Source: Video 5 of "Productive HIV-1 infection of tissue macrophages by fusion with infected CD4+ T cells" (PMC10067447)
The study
The authors co-culture HIV-1-infected CD4+ T cells with human macrophages and examine how virus passes from one cell type to the other and what in the macrophage controls this.

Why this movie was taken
It is one of the live recordings of individual encounters between infected T cells and macrophages. Jurkat T cells (a human CD4+ T cell line) were infected with a GFP-expressing HIV-1 strain (ADA-GFP-VSVG), sorted for infected cells, and added to macrophages derived from human blood monocytes about 30 min before imaging. No drug treatment is mentioned. Green is HIV-GFP; the macrophages carry no dye and are seen by transmitted light (DIC). Left panel: GFP alone. Right panel: GFP over DIC. Spinning-disk confocal, 60x oil objective. The printed clock runs from 00:00 to 13:00, apparently hours:minutes, which over 261 frames is about 3 min per frame; the caption instead says one image every 7 min. No scale bar is visible in the frames supplied.

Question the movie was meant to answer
When an infected T cell and a macrophage meet, how do the two cells behave over time, and where is the GFP signal?

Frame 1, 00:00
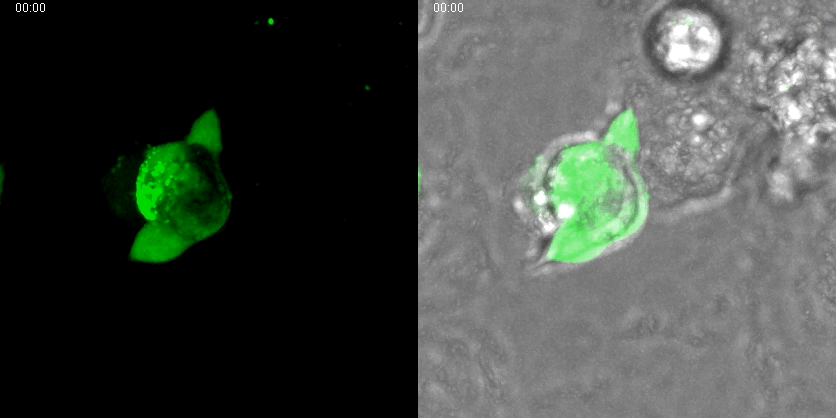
The system pairs two natural HIV-1 hosts. Infected Jurkat T cells make viral proteins and assemble particles at their plasma membrane. Macrophages are large, adherent, phagocytic cells that resist much cell-free virus but can be infected efficiently through T-cell contact. In other work, such contact can lead to particle transfer across a virological synapse, engulfment of the T cell, or Env-driven fusion of the two cells through CD4 and coreceptor (PMC9182568). GFP location should help separate these: transferred virus or an engulfed cell should stay as discrete signal inside the macrophage, whereas fusion should let diffuse GFP spread through its cytoplasm.

At the start, strong viral expression is confined to one T cell. Its diffuse GFP suggests protein filling the cytoplasm and running into two smooth, puncta-free lobes, probably protrusions. Dense puncta along one flank are probably accumulated viral protein or assembling particles. They lie away from the neighbouring granular, spread cell, probably a macrophage, so they are not polarised toward that contact. Instead that flank lies against a second, roughly tenfold dimmer cell full of bright granules, partly hidden by the T cell; whether the T cell is clasping it or only overlies it is unclear. The granular macrophage touches or nearly touches the T cell but has no detectable GFP, so no cytoplasmic sharing with it is evident yet.

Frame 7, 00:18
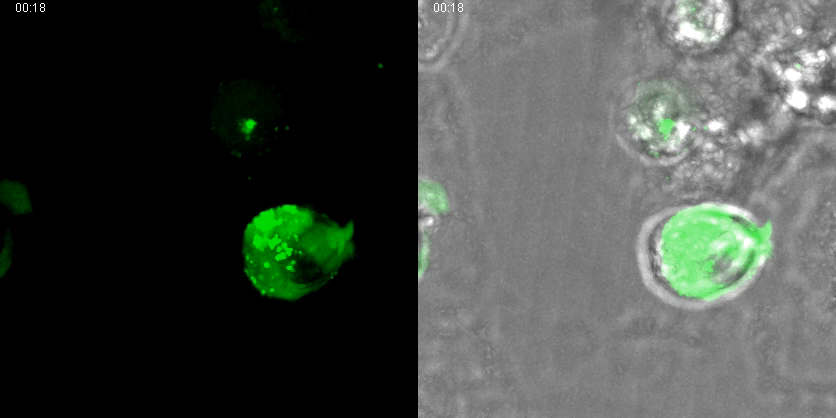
The infected T cell is probing the macrophage's edge without settling into a stable contact. It rounds up by 00:06, then repolarises with new protrusions, turning repeatedly before shifting along the macrophage border by 00:18. The dense GFP puncta mostly gather opposite the protruding side, facing the macrophage at 00:09–00:15 but no longer clearly doing so at 00:18. This fits accumulation in a uropod, the rear pole where Gag concentrates in polarised T cells in other work (PMC2965768). The patch therefore seems to follow the cell's own polarity, and its brief apposition to the macrophage is not evidence of a synapse. The complete loss and rebuilding of the lobes within minutes is what a motile T cell's protrusions would do.

The dim, granule-filled cell comes out from beside the T cell and lies against the macrophage from 00:06, showing faint diffuse GFP and one bright focus. It is rounded and does not protrude; whether it is a weakly expressing T cell or has acquired virus is unclear. The macrophage shows no diffuse GFP, so there is still no sign of fusion.

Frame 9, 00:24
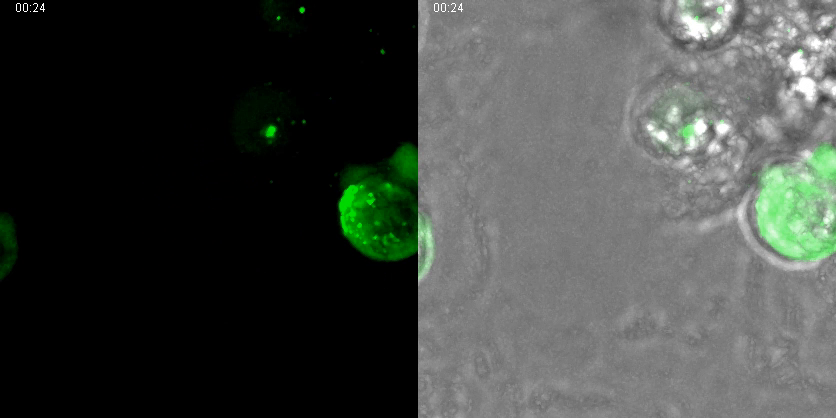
The infected T cell crawls along the macrophage's border, covering very roughly one cell diameter in six minutes and keeping its polarity. At 00:21 it spreads two broad, evenly labelled protrusions forward with a taut concave edge between them, probably an actin-driven front. By 00:24 the body has rounded and its protrusions sit on the side facing the macrophage, though part of the cell now lies outside the field.

The dense puncta stay mainly on the trailing flank, with some scattered over the body. This strengthens the uropod interpretation: viral protein is probably being held at the cell's rear, and the protrusions meeting the macrophage carry little of it. Contact alone has therefore not drawn the puncta to the interface.

The faint cell keeps its compact focus, with a few tiny puncta beside it over the granular macrophage region. Those could be particles or debris on or inside the macrophage. No diffuse GFP spreads through the macrophage, so fusion remains unsupported.

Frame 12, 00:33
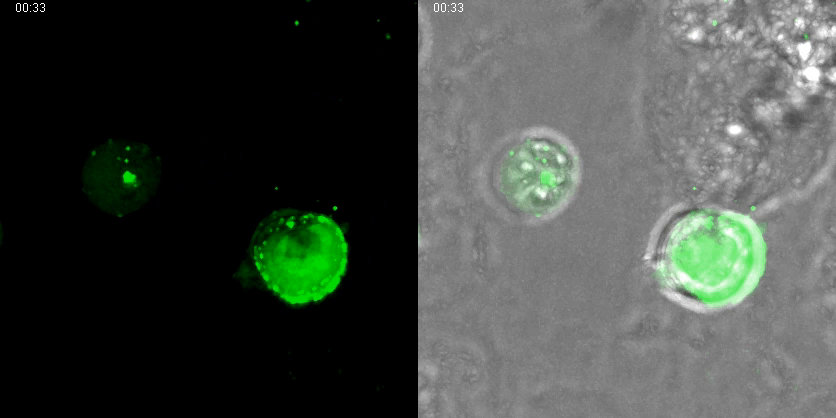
The infected T cell reverses its polarity and stays mobile rather than locking onto the macrophage. By 00:27 it has extended a broad protrusion away from the macrophage, by 00:30 this is a shorter lobe pointing along the border, and by 00:33 the cell is nearly round, about one diameter from where it was. As it rounds, the dense flank patch breaks up and puncta line most of its rim. This supports the idea that polarity sets their position; loss of the rear pole probably lets surface viral clusters disperse. The side facing the macrophage is not enriched, so no synapse is evident. A new punctum just outside the T cell by the macrophage's edge could be a shed particle or one on a membrane tether; uptake is not shown.

The faint cell separates from the macrophage by 00:27, taking its focus along, so that signal belonged to this cell. Its round, protrusion-free shape suggests passive drift or weak adhesion. The macrophage still lacks diffuse GFP, so fusion remains unsupported.

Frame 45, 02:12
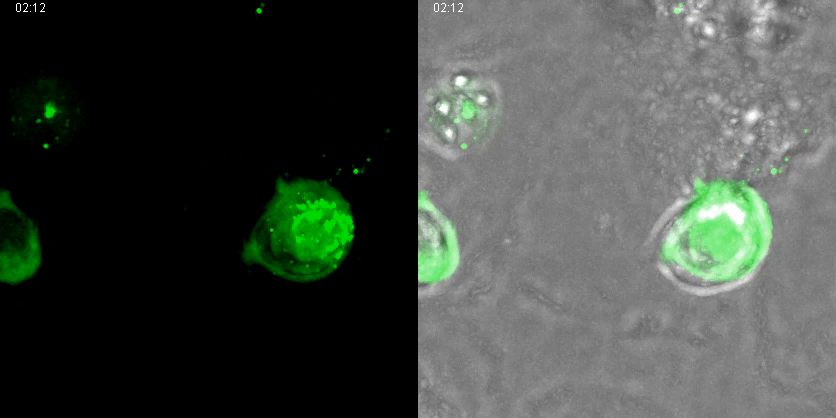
The infected T cell stays at the macrophage's border for over an hour and a half, yet never settles into a stable synapse. It shifts along the edge from 01:03, is back by 01:15, and keeps extending new protrusions in different directions. Its dense GFP patch re-forms by 00:48, loosens at 01:15–01:18, regathers at 01:24 and scatters again at 01:39. That reversibility supports surface viral clusters being herded by the cell's changing polarity. From 01:54 to 02:03 the puncta lie toward the macrophage, but by 02:12 they no longer clearly do.

Small puncta recur between the T cell and macrophage from about 01:00, forming a short trail along the macrophage's edge by 02:00–02:12. These are probably shed particles or membrane fragments, held on the surface or on tethers; internalisation is not shown. The macrophage still lacks diffuse GFP, so fusion remains unsupported.

The faint cell keeps its dim diffuse GFP and its focus throughout, but its many small granules give way to fewer, larger bright bodies. It stays round and makes no protrusions, so it is probably degenerating with its membrane still intact. Another bright, shape-changing cell hovers at the field's edge, away from this macrophage.

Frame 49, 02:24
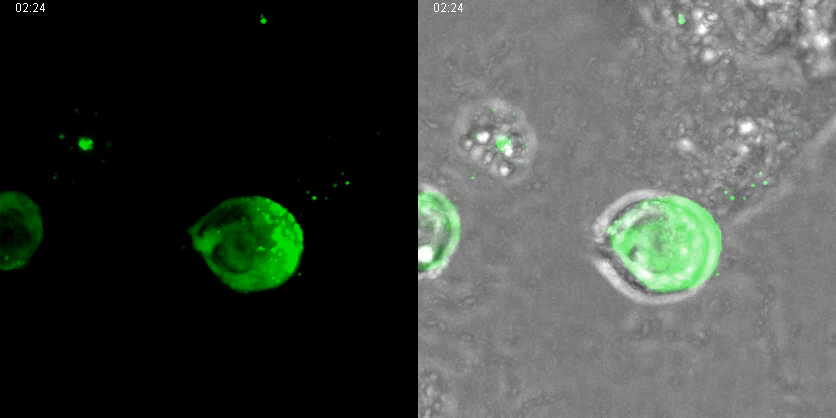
The infected T cell probes the macrophage, then turns its back and pulls away. At 02:15 it reaches a tapering protrusion toward the macrophage. By 02:21 its main protrusion points the opposite way, and by 02:24 the body has shifted off with a pointed end leading. The dense puncta face the macrophage at 02:18–02:21, then gather on the trailing flank. This again fits a uropod: the virus-rich pole faced the macrophage as the cell turned to leave, so that alignment need not mean a synapse.

The small puncta stay behind as the T cell retreats, now over the macrophage's margin. Most are therefore probably detached particles or membrane fragments stuck to the macrophage, though fine tethers or uptake cannot be excluded. The macrophage still shows no diffuse GFP, so fusion remains unsupported.

The degenerating cell loses all its diffuse GFP between 02:15 and 02:18, while its focus, puncta and outline stay. So abrupt a loss, within three minutes, suggests that its membrane gave way and mobile GFP leaked out, leaving only protein held in aggregates or membranes; slow degradation would not do this.

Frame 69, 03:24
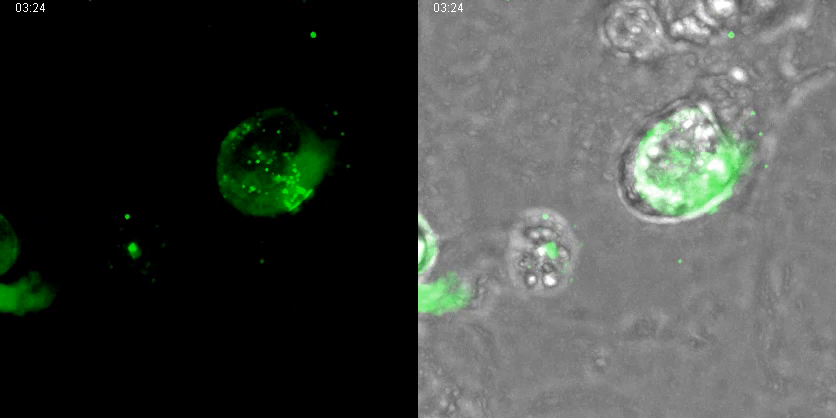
The infected T cell's retreat was brief: it returns and, by 03:24, lies over or against much of the macrophage's granular body, their most extensive overlap so far. It protrudes along the macrophage's border by 02:33, reaches onto the granular region by 02:45, then rounds up at 02:54. At 03:03 its dense puncta cap the macrophage-facing side while a protrusion points away, again fitting a uropod. By 03:15 they have split into separate patches, so that alignment does not hold.

At 03:24 a smooth, evenly labelled lobe extends to the macrophage side, with puncta mostly behind it and along one flank. Coarse granules appear within the T cell's outline where GFP is weak; these may be macrophage granules above or below it. Crawling over the macrophage, early engulfment and early fusion all remain possible, but the visible macrophage still lacks diffuse GFP.

Fewer shed puncta are visible between the cells, perhaps covered by the T cell, displaced or taken up. The degenerating cell drifts farther away, keeping its focus.

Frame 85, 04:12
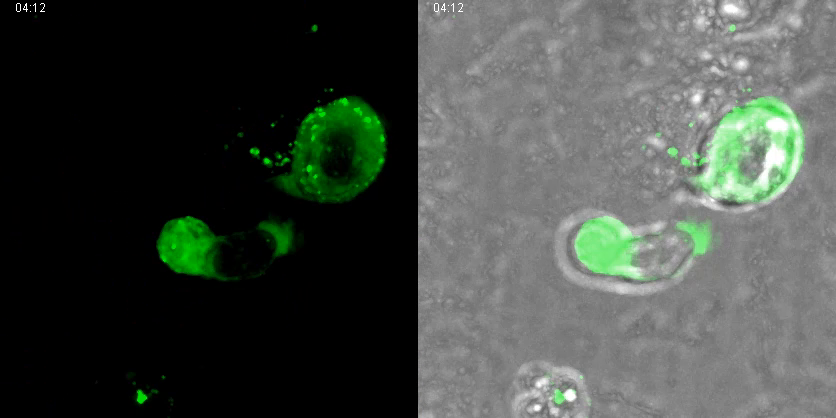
The infected T cell crosses the macrophage's granular body and comes out on its other side as a separate, motile cell, so the overlap at 03:24 was crawling rather than engulfment or fusion. It withdraws to the margin by 03:39, flattens along it at 03:48, then leads with a broad lobe across the granular region at 03:57. Spiky protrusions follow at 04:03, and by 04:12 it is rounded again with a short tail toward the macrophage.

As the T cell passes, a trail of puncta, some larger than before, persists over the macrophage and falls behind its rear. These are probably viral particles or membrane fragments shed from the uropod and stuck to the macrophage; fine tethers or uptake remain possible. The macrophage still lacks diffuse GFP.

A second, elongated infected T cell arrives past the degenerating cell, its front lobe now near this pair. Its GFP-poor middle may be the nucleus squeezed between front and rear, though a large vacuole is possible.

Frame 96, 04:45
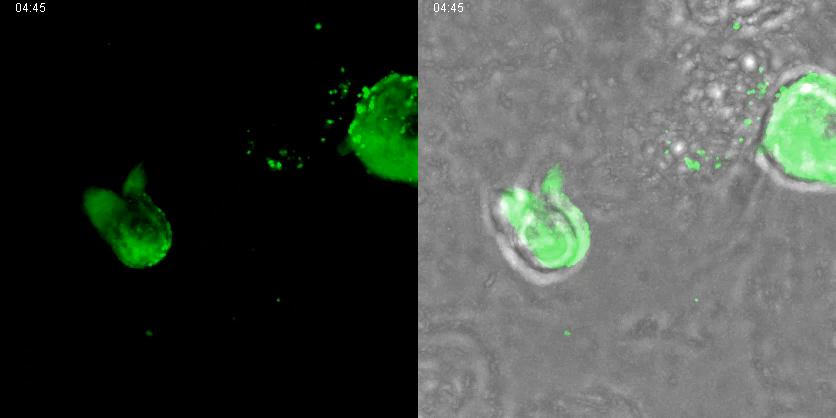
The infected T cell moves to the macrophage's far margin, and virus-associated signal stays behind. From 04:18 to 04:33 it extends and withdraws protrusions and rounds up, with its puncta over the body's middle. By 04:39 it has shifted so that part of it lies outside the field, but its inner flank still abuts the macrophage's granular body. By 04:45 dense puncta line that macrophage-facing flank, again fitting a trailing uropod. The older cluster keeps its place over the macrophage as the T cell moves off it, and a second group of puncta appears on the macrophage just beside the T cell from 04:42. This strengthens the case for detached, adherent particles or membrane fragments; some new ones could still be tethered. Uptake is not shown, and the macrophage still lacks diffuse GFP.

The second T cell makes no lasting contact. Its front retracts, swings round and points away by 04:30. At 04:39 the leading lobe is smooth and evenly labelled, while puncta stud the rounded trailing body, so rear-biased puncta are not peculiar to the first cell. By 04:45 it is compact with two protrusions. Its GFP-poor compartment deforms strikingly as the cell squeezes its middle, so it is probably the nucleus, though a large vacuole is possible.

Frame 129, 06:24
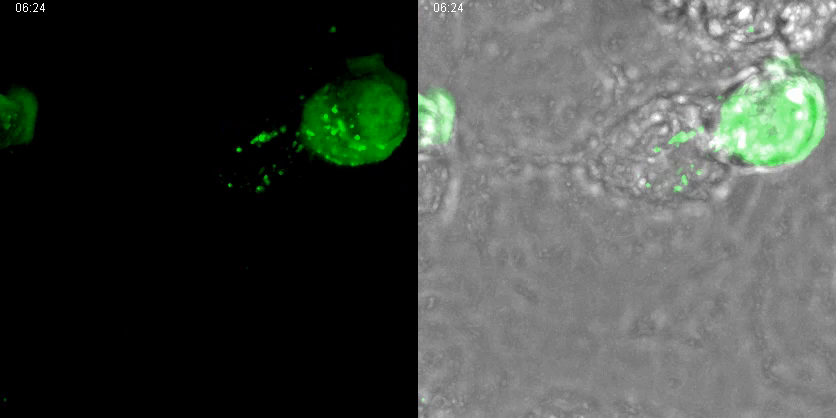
The infected T cell stays at the macrophage's margin and hands over a fresh batch of virus-associated material. At 05:18 a tapering pole crowded with puncta points at the macrophage. By 05:21–05:24 it is drawn into a thin, GFP-filled process ending in a bright clump over the macrophage, and by 05:27 the process has gone and the clump sits free on the granular body as the T cell pulls back. This is the clearest deposition so far, and it looks like a retracting rear process, perhaps a uropod tether, breaking or shedding its tip. From 05:30 the new puncta form a second row beside the older cluster, raising the resolvable puncta over the macrophage from roughly 14 before 04:45 to about 24. By 06:24 part of the new row forms a compact streak, perhaps through surface flow, gathering in endosomes, or macrophage movement. Uptake is plausible but unproven, since this view cannot separate surface from interior.

The T cell's puncta face the macrophage for much of this time, despite some scattering at 05:51. A smooth lobe swings along the border at 06:06, then another points away at 06:24. This still fits a uropod, now repeatedly apposed to the macrophage; a synapse-like contact is possible. The macrophage lacks diffuse GFP, arguing against fusion.

The second T cell elongates, rounds up and drops out of view by 06:06; an infected cell, probably the same one, reappears at the edge by 06:18.

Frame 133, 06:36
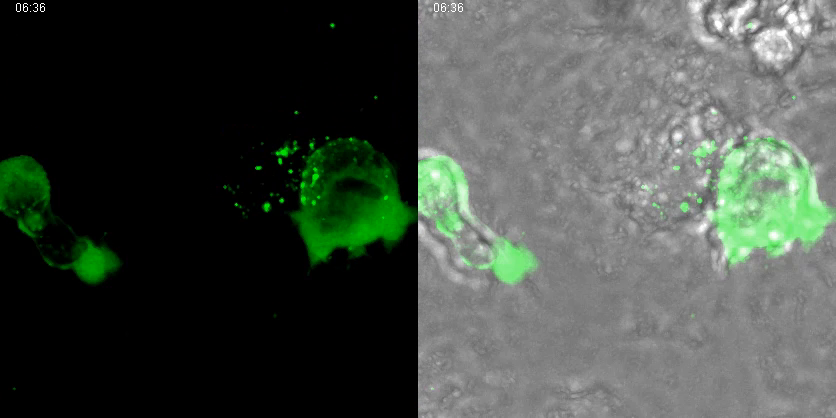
The infected T cell rebuilds a front pointing away from the macrophage's granular body, yet leaves its virus-rich flank against it. It rounds up at 06:27 with puncta on both flanks, then spreads a broad, smooth lobe at 06:30 that becomes a spiky, probably actin-driven front by 06:36. Puncta regather on the macrophage-facing and rear rim as the cell shifts along the border, so uropod sorting still explains their position without a dedicated synapse.

The deposited puncta stay over the macrophage, but the compact streak loosens into a cluster nearer the T cell. The macrophage's thin process fades and its granular body spreads, so the puncta are probably carried by macrophage movement, outside or inside. Diffuse GFP is still absent from it.

The second T cell re-enters and stretches into a dumbbell with a smooth leading lobe. Its GFP-poor middle, and a similar shape-changing one in the first cell, are probably nuclei: a GFP fused to a large viral protein such as Gag would stay out of the nucleus, and such a fusion would also explain the puncta.

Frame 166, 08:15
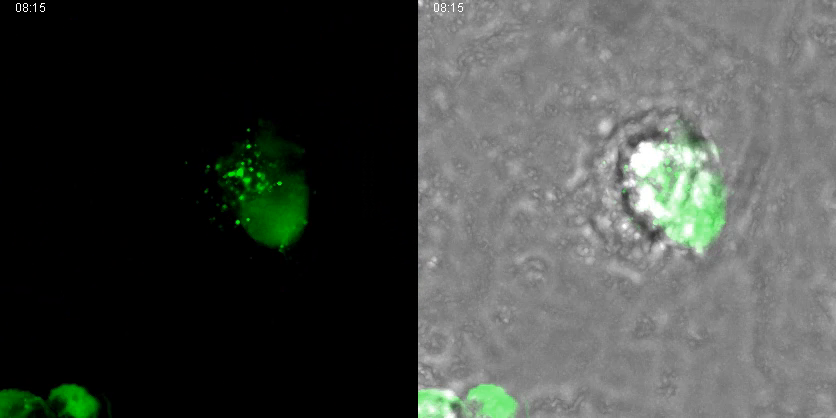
The T cell passes from side-by-side contact to climbing over the macrophage. Until 07:45 it keeps reshaping at the margin, while its dense puncta gather mainly on the macrophage-facing flank, beside the deposited ones. This repeated alignment makes a synapse-like contact more plausible, though the pole still shifts.

From 07:48 the T cell slides onto the macrophage, whose flat granular body with its deposited puncta stays visible beside it. By 08:00–08:12 the T cell is a thick, refractile body with dimmer, blurred GFP, as expected if it has rounded up on top of the macrophage and partly out of focus. At 08:09 it pushes a smooth lobe to one side; at 08:15 the lobe has moved and a fainter GFP-positive rim lies behind it. The diffuse GFP keeps a sharp outer limit, and the macrophage around it stays dark apart from puncta. Crawling over the top, as at 03:24, therefore fits best. Early engulfment cannot be excluded in this view, but cytoplasmic mixing is not seen.

The second T cell comes near with its front toward this pair at 06:42, then turns and withdraws without contact.

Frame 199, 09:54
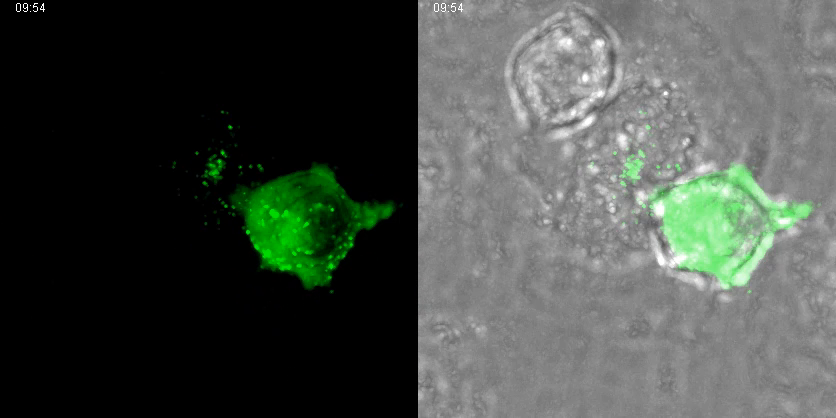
The T cell and macrophage come apart again, so the 08:15 overlap was neither lasting engulfment nor fusion. By 08:30 the T cell is a separate, two-armed body at the macrophage's margin, and the macrophage has no detectable diffuse GFP. The T cell then stays in contact, overlapping the margin again around 08:39–08:45 and otherwise rounding up and extending lobes mostly away from the macrophage.

Its puncta line the macrophage-facing side until about 09:06, then scatter over the body by 09:36–09:54, which weakens the case for a stable synapse. Its GFP-poor compartment comes in and out of view, fitting a nucleus that shifts as the cell turns.

The deposited puncta stay clustered over the macrophage while the T cell's own puncta rearrange, so most are probably now held by the macrophage, on its surface or in compartments. The macrophage is compact and thick-edged until about 09:18, then flattens and spreads, perhaps resuming adhesion.

A rounded, smooth-edged, GFP-negative cell enters by 09:15 and touches the macrophage by 09:24. It is about as large as the infected T cell and much smaller than the spread macrophage, so it is probably a Jurkat cell without viral expression. It has no visible puncta.

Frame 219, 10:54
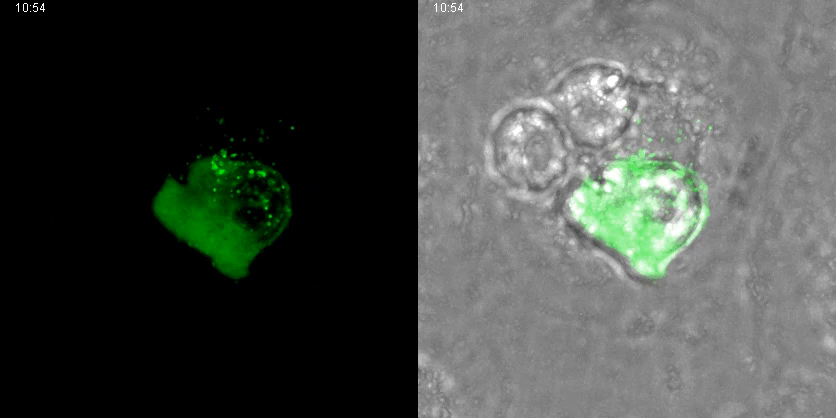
The infected T cell again slides onto the macrophage, and the two still do not share cytoplasm. Until 10:45 it stays at the margin, alternately rounding up and swinging its protrusions around, with puncta spread over much of its body. By 10:54 a broad, smooth lobe leads across one side of the macrophage, while puncta lie toward the granular region behind it. The deposited cluster barely moves, so some puncta now at the T cell's rim are probably older deposits it has reached, and this alignment is weak evidence for a synapse. The T cell's diffuse GFP is about a third dimmer than at 10:12, perhaps from flattening, focus or bleaching; the visible macrophage gains none, so fusion remains unsupported.

The GFP-negative cell resting on the macrophage divides. A bar resembling a metaphase plate crosses it at several moments between 10:27 and 10:42, it is elongated at 10:48, and by 10:51 it is two smaller rounded cells side by side, so cytokinesis took only a few minutes. Monocyte-derived macrophages rarely divide, so this fits a cycling Jurkat cell without viral expression. Two weakly GFP-positive, granular cells pass at the field's edge between about 10:03 and 10:39 without reaching this pair.

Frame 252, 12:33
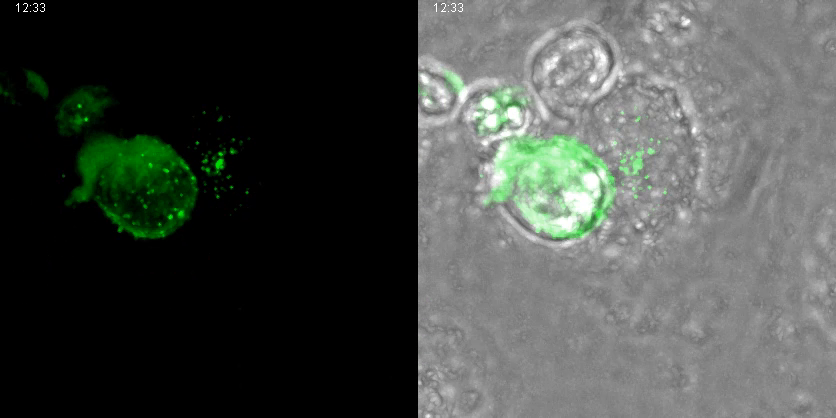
The infected T cell slides off the macrophage and leaves the deposited puncta behind, so most of the puncta at its rim at 10:54 were indeed older deposits. It sits at the margin by 11:03–11:18, then makes a series of fresh incursions. At 11:21–11:24 it climbs onto the macrophage's thin side and its rim reaches the deposited cluster; at 11:30 a smooth, nearly puncta-free lobe points straight at the cluster. It presses against it again at 11:48–11:51, and a lobe covers the macrophage's edge at 12:00. By 12:09 it is back at the margin, and by 12:33 it is rounded with small protrusions facing away. Its own puncta stay scattered, so no lasting synapse-like focus forms, and these contacts add no obvious new deposits.

The macrophage flattens into a broad, well-spread cell. The deposited cluster keeps its place over the granular body, shifting by no more than a fraction of a T-cell diameter, even as the T cell works its way round the border. This strengthens the case that the macrophage holds the virus-associated material, either on its surface or in compartments. The lack of diffuse GFP still argues against fusion.

Other weakly GFP-positive cells arrive from about 11:33. One, coarsely granular and probably degenerating, lies next to the T cell by 12:33. The GFP-negative neighbours remain negative.

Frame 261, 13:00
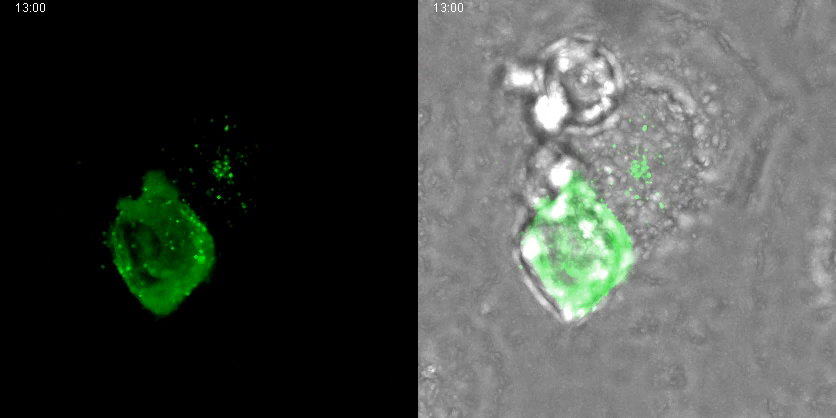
The infected T cell makes one more brief incursion onto the macrophage, then withdraws without fusing or leaving a stable synapse. By 12:48 it reaches two smooth lobes over the macrophage's granular body, with its puncta mainly on the cell body behind them. Over the next three to six minutes these protrusions retract, and by 12:54 new lobes point away while puncta line the macrophage-facing rim, again fitting rapid actin-driven repolarisation that reverses front and rear. At 13:00 the cell is tapered at both ends and its puncta sit on both flanks, so that alignment was transient too.

The deposited cluster stays over the still-spread macrophage, with small rearrangements. After 13 hours of intermittent contact, the lasting result is retained, discrete virus-associated signal, consistent with particle or membrane-fragment transfer; uptake and productive infection remain unproven. The macrophage's lack of diffuse GFP argues against fusion.

The weakly positive, granular cell beside the T cell loses its diffuse GFP between about 12:51 and 13:00, while a body like it stays wedged there in transmitted light. It has therefore probably lost membrane integrity, as the first dying cell did. Highly refractile, GFP-negative bodies appear beside it from 12:57 and may be cell debris.

